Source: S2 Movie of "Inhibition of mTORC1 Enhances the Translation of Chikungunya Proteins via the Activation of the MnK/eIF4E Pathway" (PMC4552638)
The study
The authors infect cultured cells and mice with chikungunya virus (CHIKV), change the activity of the kinase complex mTORC1 with drugs or siRNA, and test what this does to infection and to the making of viral proteins.

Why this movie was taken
It is the drug-treated half of a pair. Mouse embryonic fibroblasts (MEFs) were infected with CHIKV-GFP (MOI = 1) in the presence of TORISEL, an mTORC1 inhibitor; S1 Movie is the same infection without TORISEL. The recombinant virus carries GFP under its subgenomic promoter, so green reports viral gene expression in infected cells; uninfected cells carry no label. One panel, GFP channel only, live imaging in an IncuCyte incubator microscope. The methods give one frame per hour; the printed clock runs from day 0, 0:00 to day 1, 0:00. Whether clock zero is the moment of virus addition is not stated. Printed scale bar 300 µm.

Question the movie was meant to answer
How does the GFP signal (number of green cells, brightness, position) behave over about a day in infected, TORISEL-treated cells?

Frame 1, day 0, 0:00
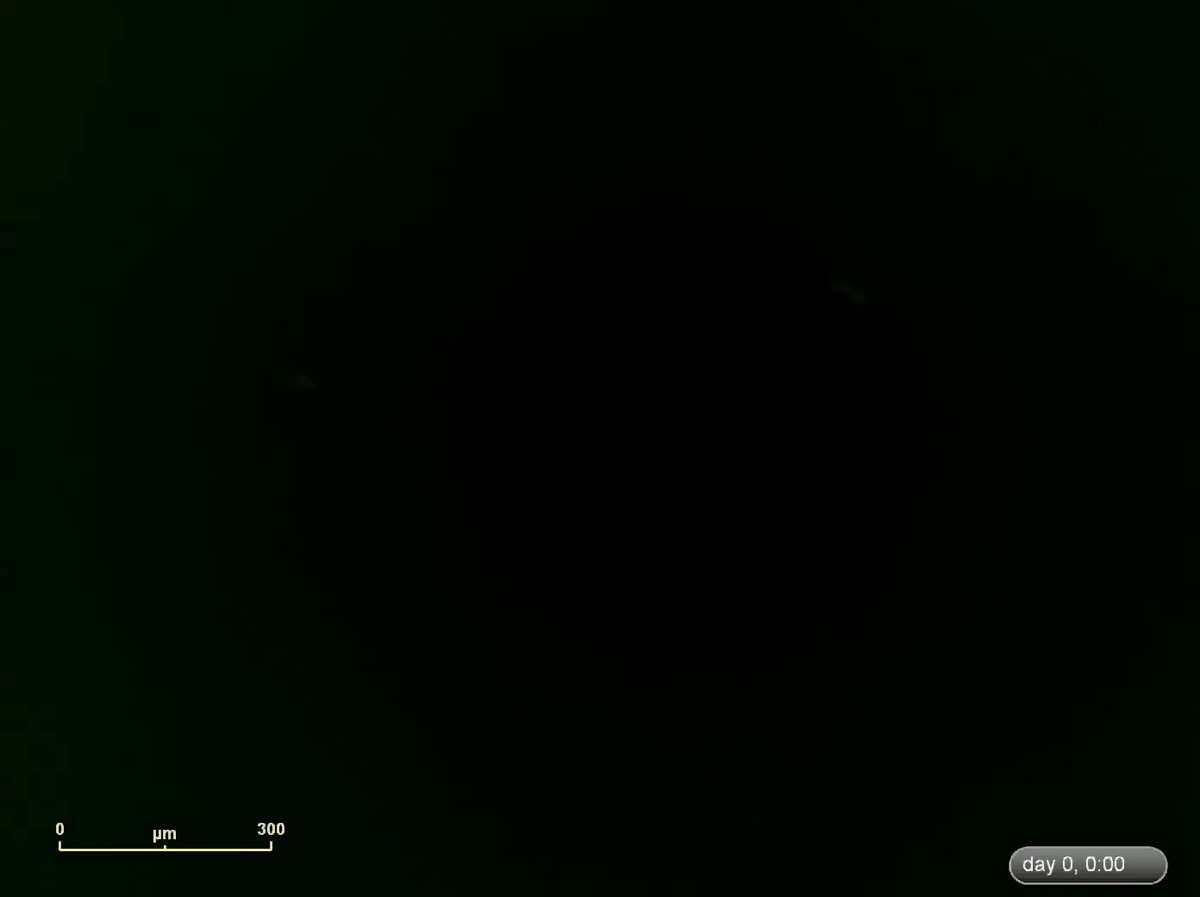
The system is a culture of mouse fibroblasts exposed to chikungunya virus, nearly all of them still without detectable viral gene expression. From other work, this alphavirus enters by endocytosis and its plus-strand RNA genome is translated at once into the replicase. The replicase copies the genome through a minus strand, then drives a subgenomic promoter that normally makes the structural proteins. Here that promoter also makes GFP, so a cell should light up only after entry, replicase synthesis and RNA replication, usually several hours in.

The host supplies the ribosomes, and mTORC1 normally promotes cap-dependent translation by phosphorylating 4E-BPs and S6 kinases. TORISEL (temsirolimus), a rapamycin analogue, binds FKBP12 and inhibits mTORC1, more completely toward S6 kinase than toward 4E-BPs. The test is whether viral expression falls, persists or rises; mTORC1 also restrains autophagy and supports interferon production, so either direction is plausible. Judging the drug's effect needs the untreated movie.

Only two faint, roughly cell-sized spots stand out, and only after brightening. They could be early-expressing cells or autofluorescent debris; persistence and brightening would favour expression. The broad glow toward the edges is uneven background, not infection. The unlabelled fibroblasts are invisible, so darkness says nothing about their number or health.

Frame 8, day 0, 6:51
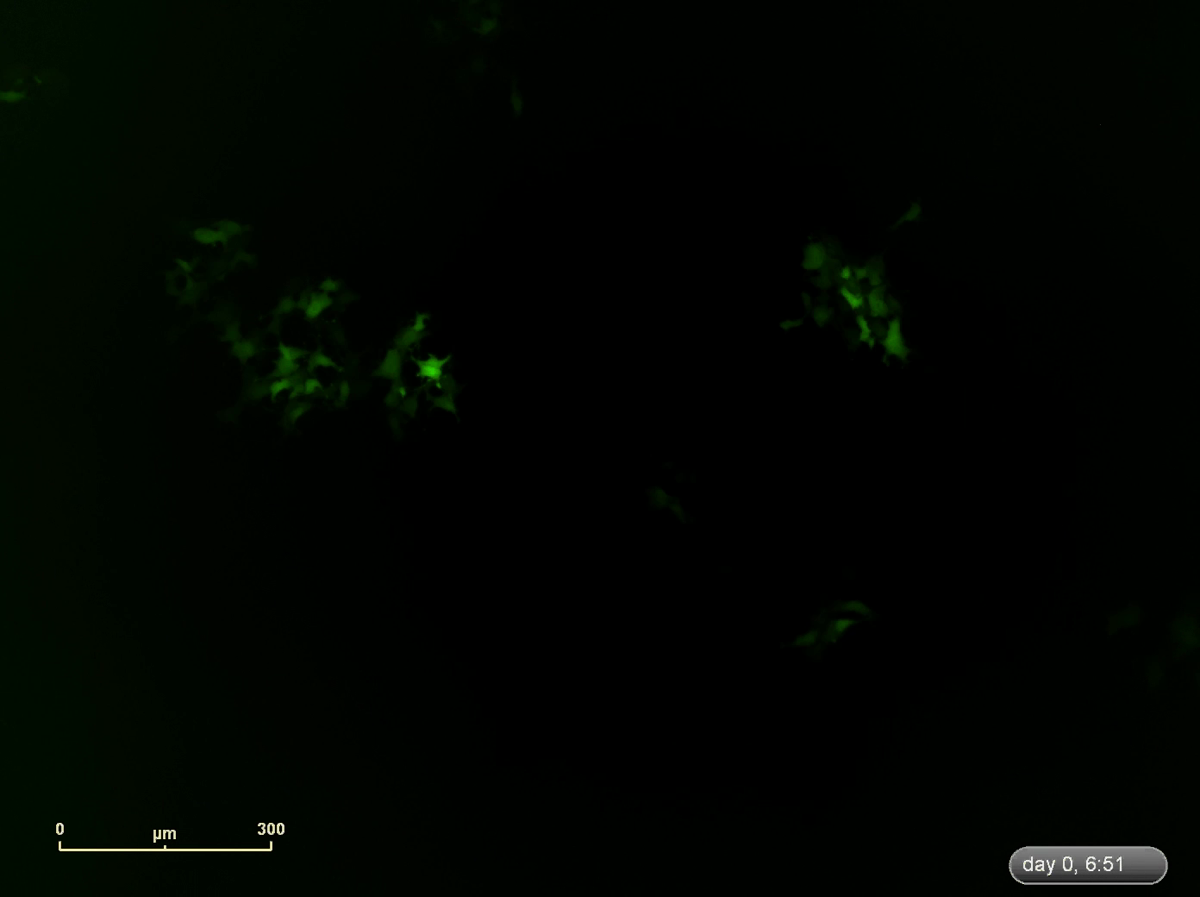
The virus has completed entry and genome replication in a growing set of fibroblasts, which now make GFP from subgenomic RNA. Both faint early spots persisted and brightened, favouring true expression over debris and suggesting that virus was added some hours before clock zero. GFP-positive cells went from a scattered few by about 4 h to dozens, most joining groups around early-lit cells, while others appeared at separate sites.

That pattern suggests foci, probably from progeny virus reaching neighbours. Alternatively, neighbours infected at the outset are expressing late, or the unlabelled cells simply grow in patches. Hourly GFP images cannot separate these.

Brightness differs widely between cells, probably reflecting different start times and RNA loads. The brightest cell changed from spindle to star-shaped, so it is still spread and remodelling rather than rounding up. Small bright bodies lay beside it from about 5 h, either tips of processes or early fragments, and the first rounded dark gaps are already ringed by GFP-positive cells.

Viral expression continues with TORISEL present. The untreated field also began with about two faint spots, but its GFP-positive area is now about tenfold smaller. That points toward stimulation by the drug, although one field with so few founder cells per condition is weak evidence.

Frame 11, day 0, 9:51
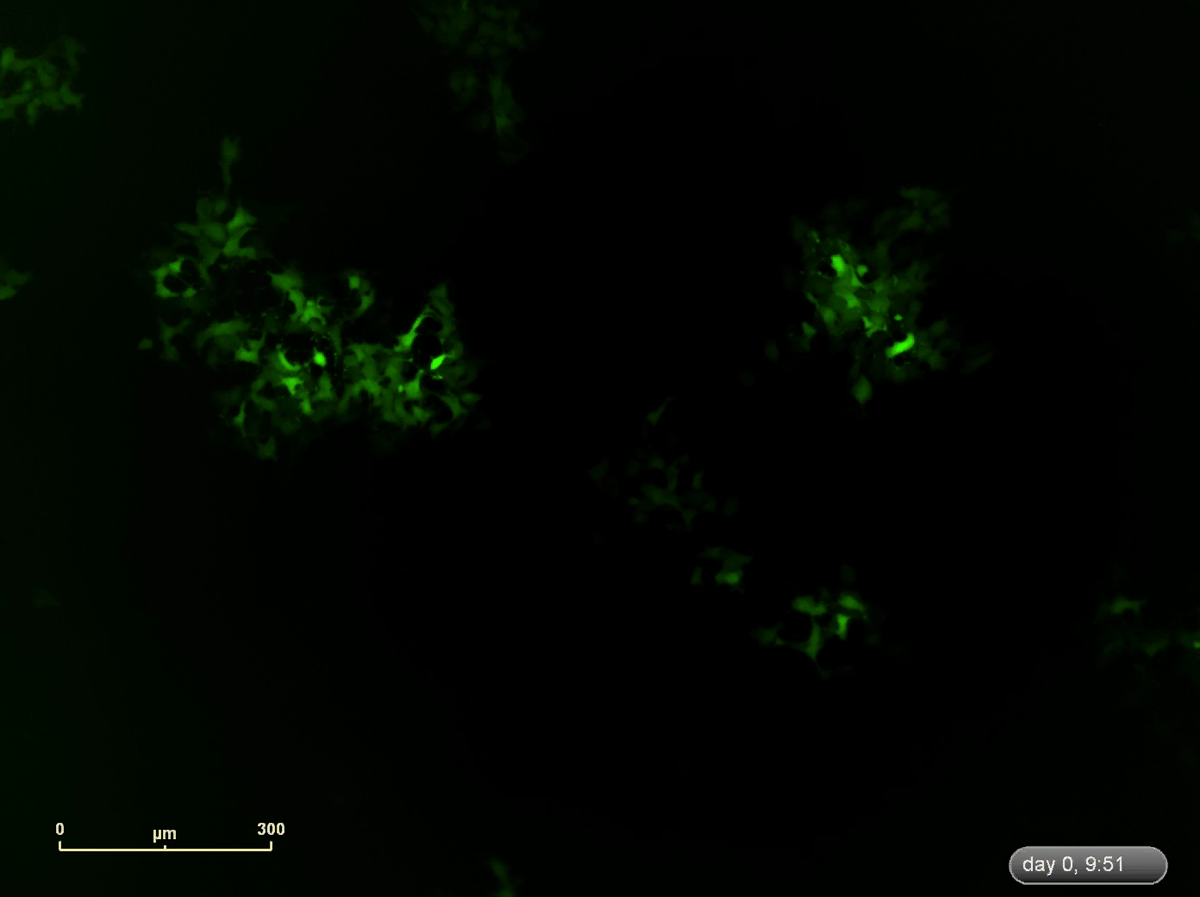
Infection is now extending outward from the established foci, and the earliest-expressing fibroblasts are showing clearer damage. New GFP-positive cells appeared mainly at the rims, up to about 40 µm, or one or two cell widths, further out in three hours. The neighbouring foci merged into one patch, and small foci grew at separate sites. This inside-to-outside order strengthens the case for progeny virus infecting neighbours, although delayed expression within patches of cells remains possible. The rim cells are dimmer, as expected if they started making GFP later.

Inside the older foci, several of the brightest cells have become compact or thin, and the small bright bodies first seen beside one cell are now numerous around the gaps. They are probably blebs, broken processes or fragments of dying cells, consistent with CHIKV's known cytopathic effect. The star-shaped cell has since bent and narrowed against a dark gap that lies partly where its arms had been spread, which favours retraction there. Other gaps were dark from the start and could be lost cells or GFP-negative neighbours. TORISEL has not stopped either viral expression or the enlargement of foci.

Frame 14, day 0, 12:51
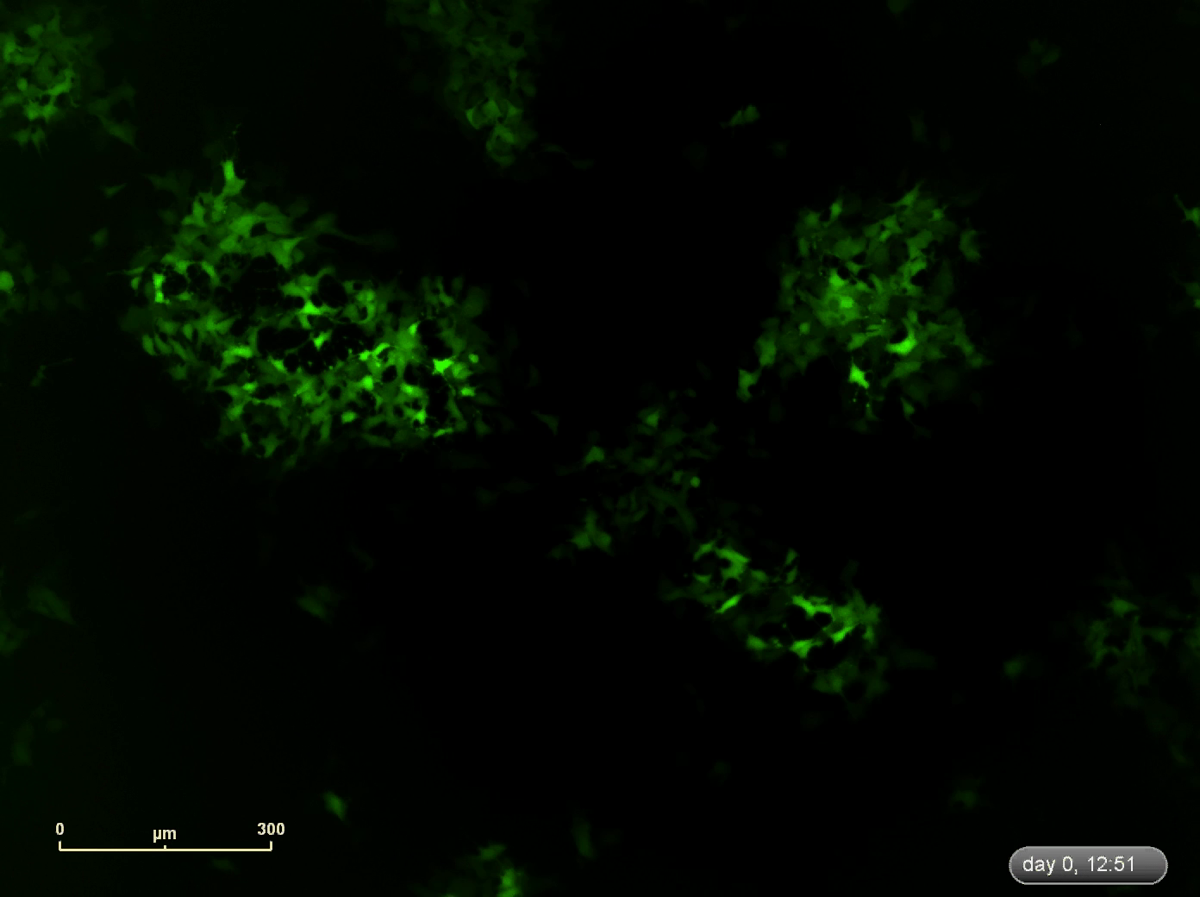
Chikungunya virus is now both filling in its foci and turning up in isolated fibroblasts far from them. In the large merged patch, dim cells brightened and more neighbours lit up, closing the notch between its original lobes, while the smaller foci thickened and joined into a band. Over the last two hours, mostly dim single GFP-positive cells appeared across previously dark areas. They probably mark a second round, seeded by progeny virus drifting in the medium, although slow expression from the original inoculum would look similar. Their presence shows that fibroblasts also occupy the spaces between foci, which weakens the patchy-growth explanation.

Damage deepened in the oldest part of the large patch: gaps widened, with thin GFP-positive strands stretched across them and particles scattered inside. The strands favour retraction or loss of infected cells over GFP-negative neighbours, probably a cytopathic effect. With TORISEL present, new expression still outpaces this loss.

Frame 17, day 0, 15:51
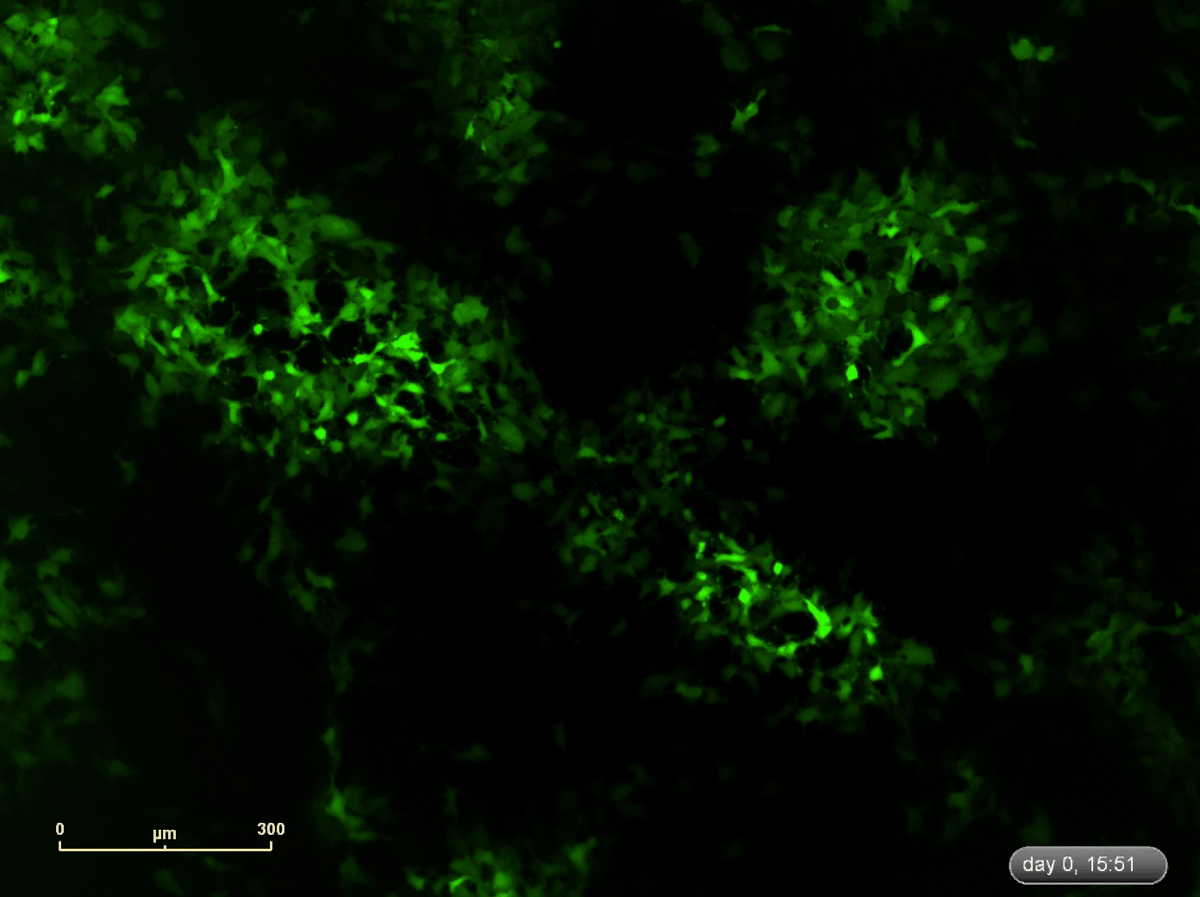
Chikungunya virus is now spreading both from its old foci and around the scattered fibroblasts. The large patch gained a rim of dim GFP-positive cells reaching about 60 µm beyond its earlier edge and nearly bridged the gap to the band of smaller foci. Several isolated cells persisted, brightened and acquired GFP-positive neighbours, which fits new foci founded by progeny virus. Since expression probably takes hours after entry, most of these rim cells were likely infected before this interval, so the true front lies ahead of the GFP edge. The areas still dark may be in that lag, uninfected or sparsely populated.

Damage is spreading too. More compact, rounded, very bright cells appeared in the older foci, probably rounding up and dying. In the band, small gaps coalesced into one smooth-edged hole ringed by bright cells, as expected if cells detach and their still-attached neighbours pull back. A second gap persists just beyond the bright cells on one side of it. Yet most GFP-positive cells remain spread, so expression still outpaces loss with TORISEL present.

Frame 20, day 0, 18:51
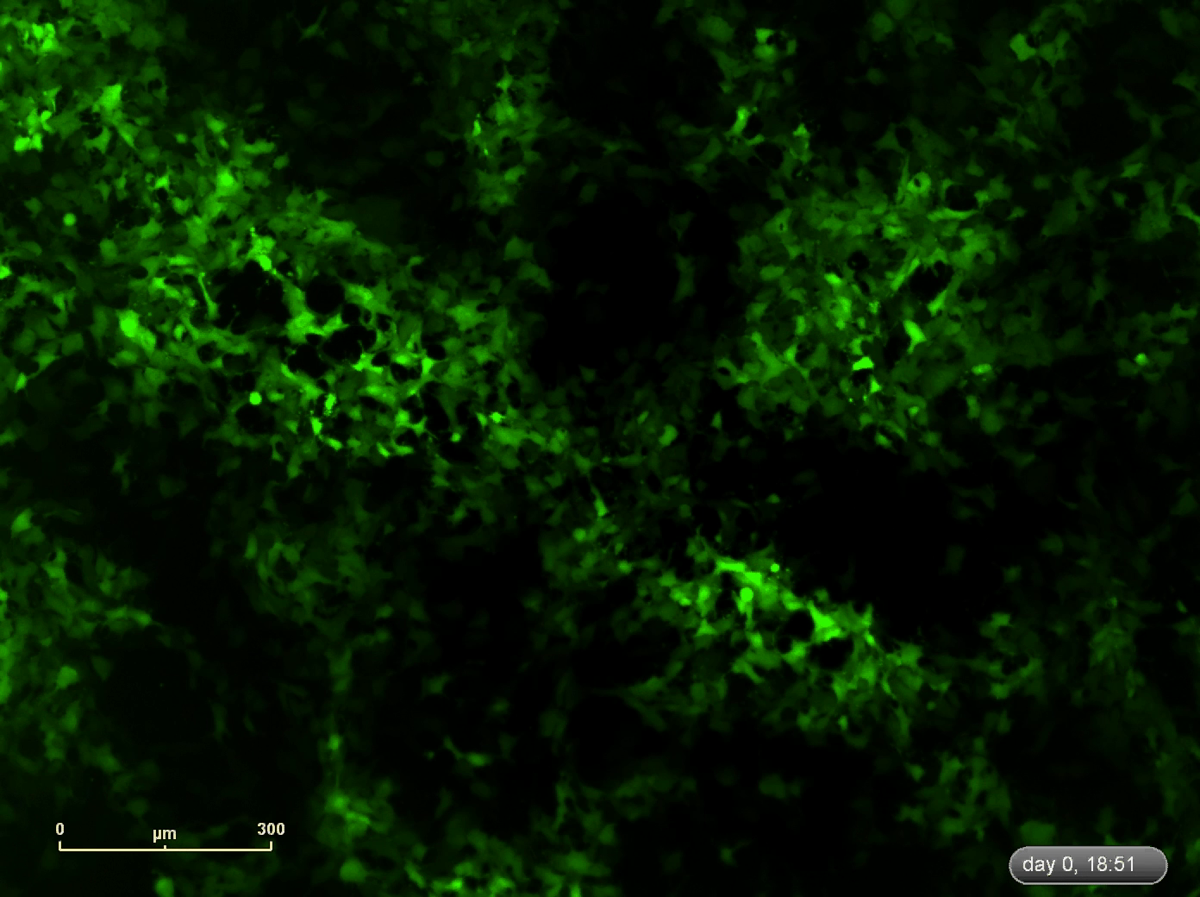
Chikungunya virus is turning separate foci into a nearly continuous infected sheet. Dim GFP-positive fibroblasts joined the large patch to the band, blurred the edge of the round focus and formed a broad group below the large patch. So many cells lighting up together probably reflects virus released hours earlier, from foci and scattered cells alike. Two areas beside bright foci stayed largely dark, with only a few dim cells, so they may be sparsely populated or still lagging; patchy growth remains a reasonable explanation there.

Cell death continues in the older foci: a bright compact cell in the large patch broke into a cluster of particles, probably by blebbing. In the band, the bright cells between the hole and the neighbouring gap thickened into a broad wedge, while newly expressing cells lit up around the second gap and gave it a sharp outline. The hole itself stayed open, about 60 µm across, so infected fibroblasts shifted and spread along its edge without closing it. With TORISEL present, new expression clearly exceeds visible loss.

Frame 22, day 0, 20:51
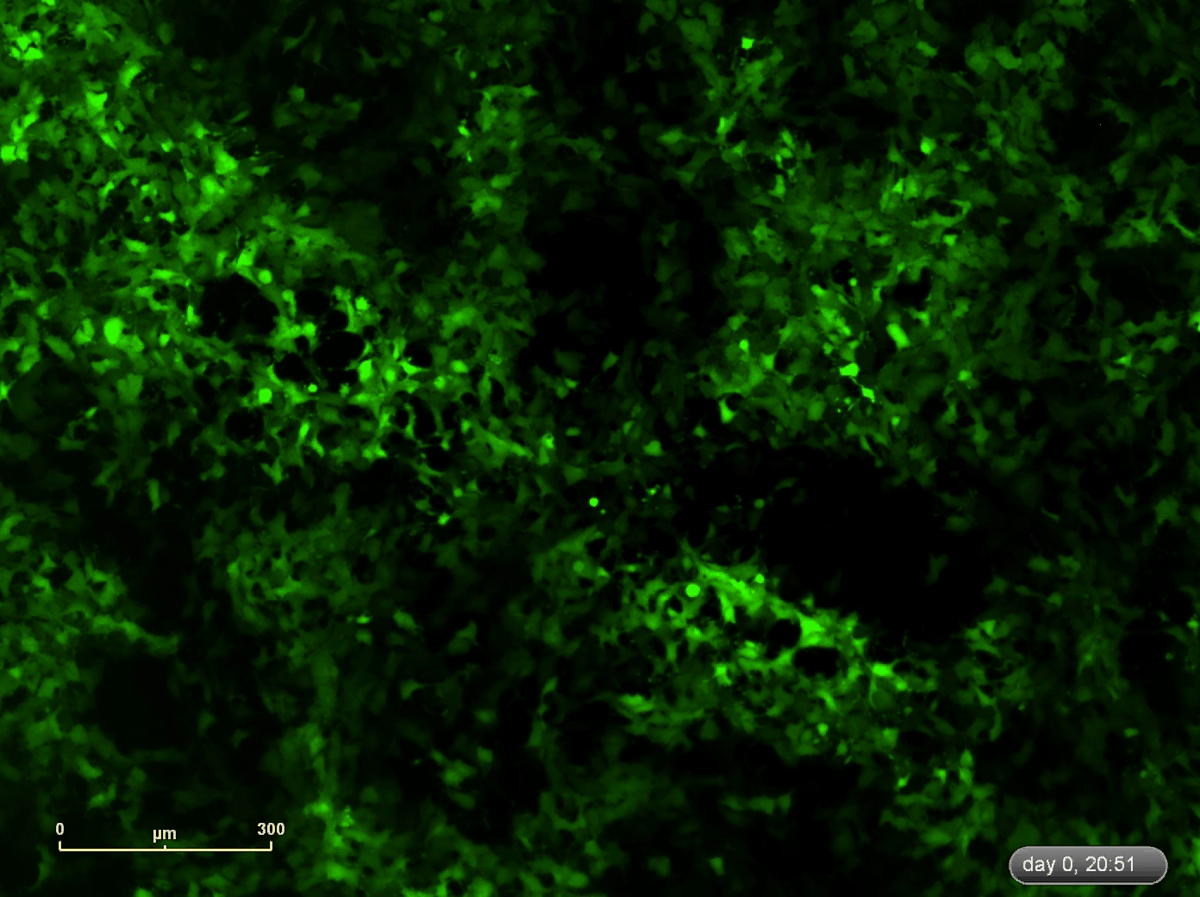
Chikungunya virus is now expressing in fibroblasts across most of the culture, and the foci are losing their separate outlines. Dim GFP-positive cells filled in below the large patch and beside the round focus, while many earlier dim cells brightened. The brightest old cells gained nothing overall; about half of the rise came from places that were dark two hours earlier and most of the rest from cells that had been dim. So viral expression is building up in the younger infections and has levelled off in the oldest.

The two dark areas have diverged. The one between the large patch and the round focus gained dim cells, so part of it was simply lagging. The one between the round focus and the band stayed almost empty, so it is probably sparsely populated, although uninfected cells would also be invisible.

Death is reaching younger regions: where the large patch meets the band, spread bright cells gave way to small round bodies and particles. In the oldest area, the strand between two holes thinned as its cells contracted. With TORISEL present, new expression still exceeds visible loss.

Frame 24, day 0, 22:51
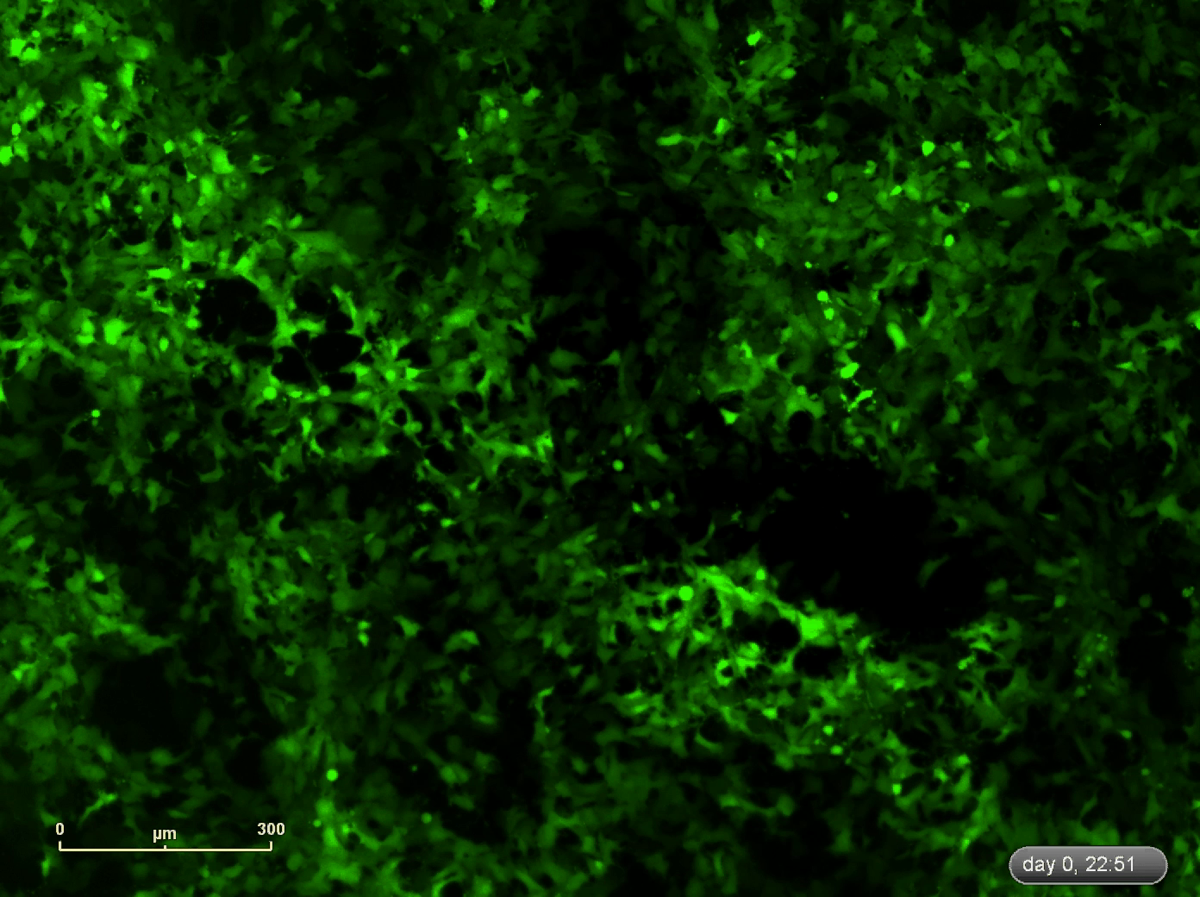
Chikungunya virus is now expressing in nearly every region where fibroblasts can be detected, while more infected cells are rounding up. Dim GFP-positive cells brightened and filled in beneath the band and around the lower end of the dark area beside the large patch. The rise was steady over both hours and concentrated in these younger regions, while the oldest part of the large patch barely changed. That pattern fits real viral expression in recently infected cells, with the earliest cells already at a plateau.

The area between the round focus and the band stayed almost empty, further favouring sparse cells there over a lag.

More small, round, bright cells appeared in the round focus and below the band, and a gap widened at the round focus's lower edge. One round cell in the band kept its GFP for the full two hours, so its membrane has probably not ruptured; that is also long for mitotic rounding. In the oldest area, adjoining gaps nearly merged as the strand between them thinned. With TORISEL present, most infected cells remain spread.

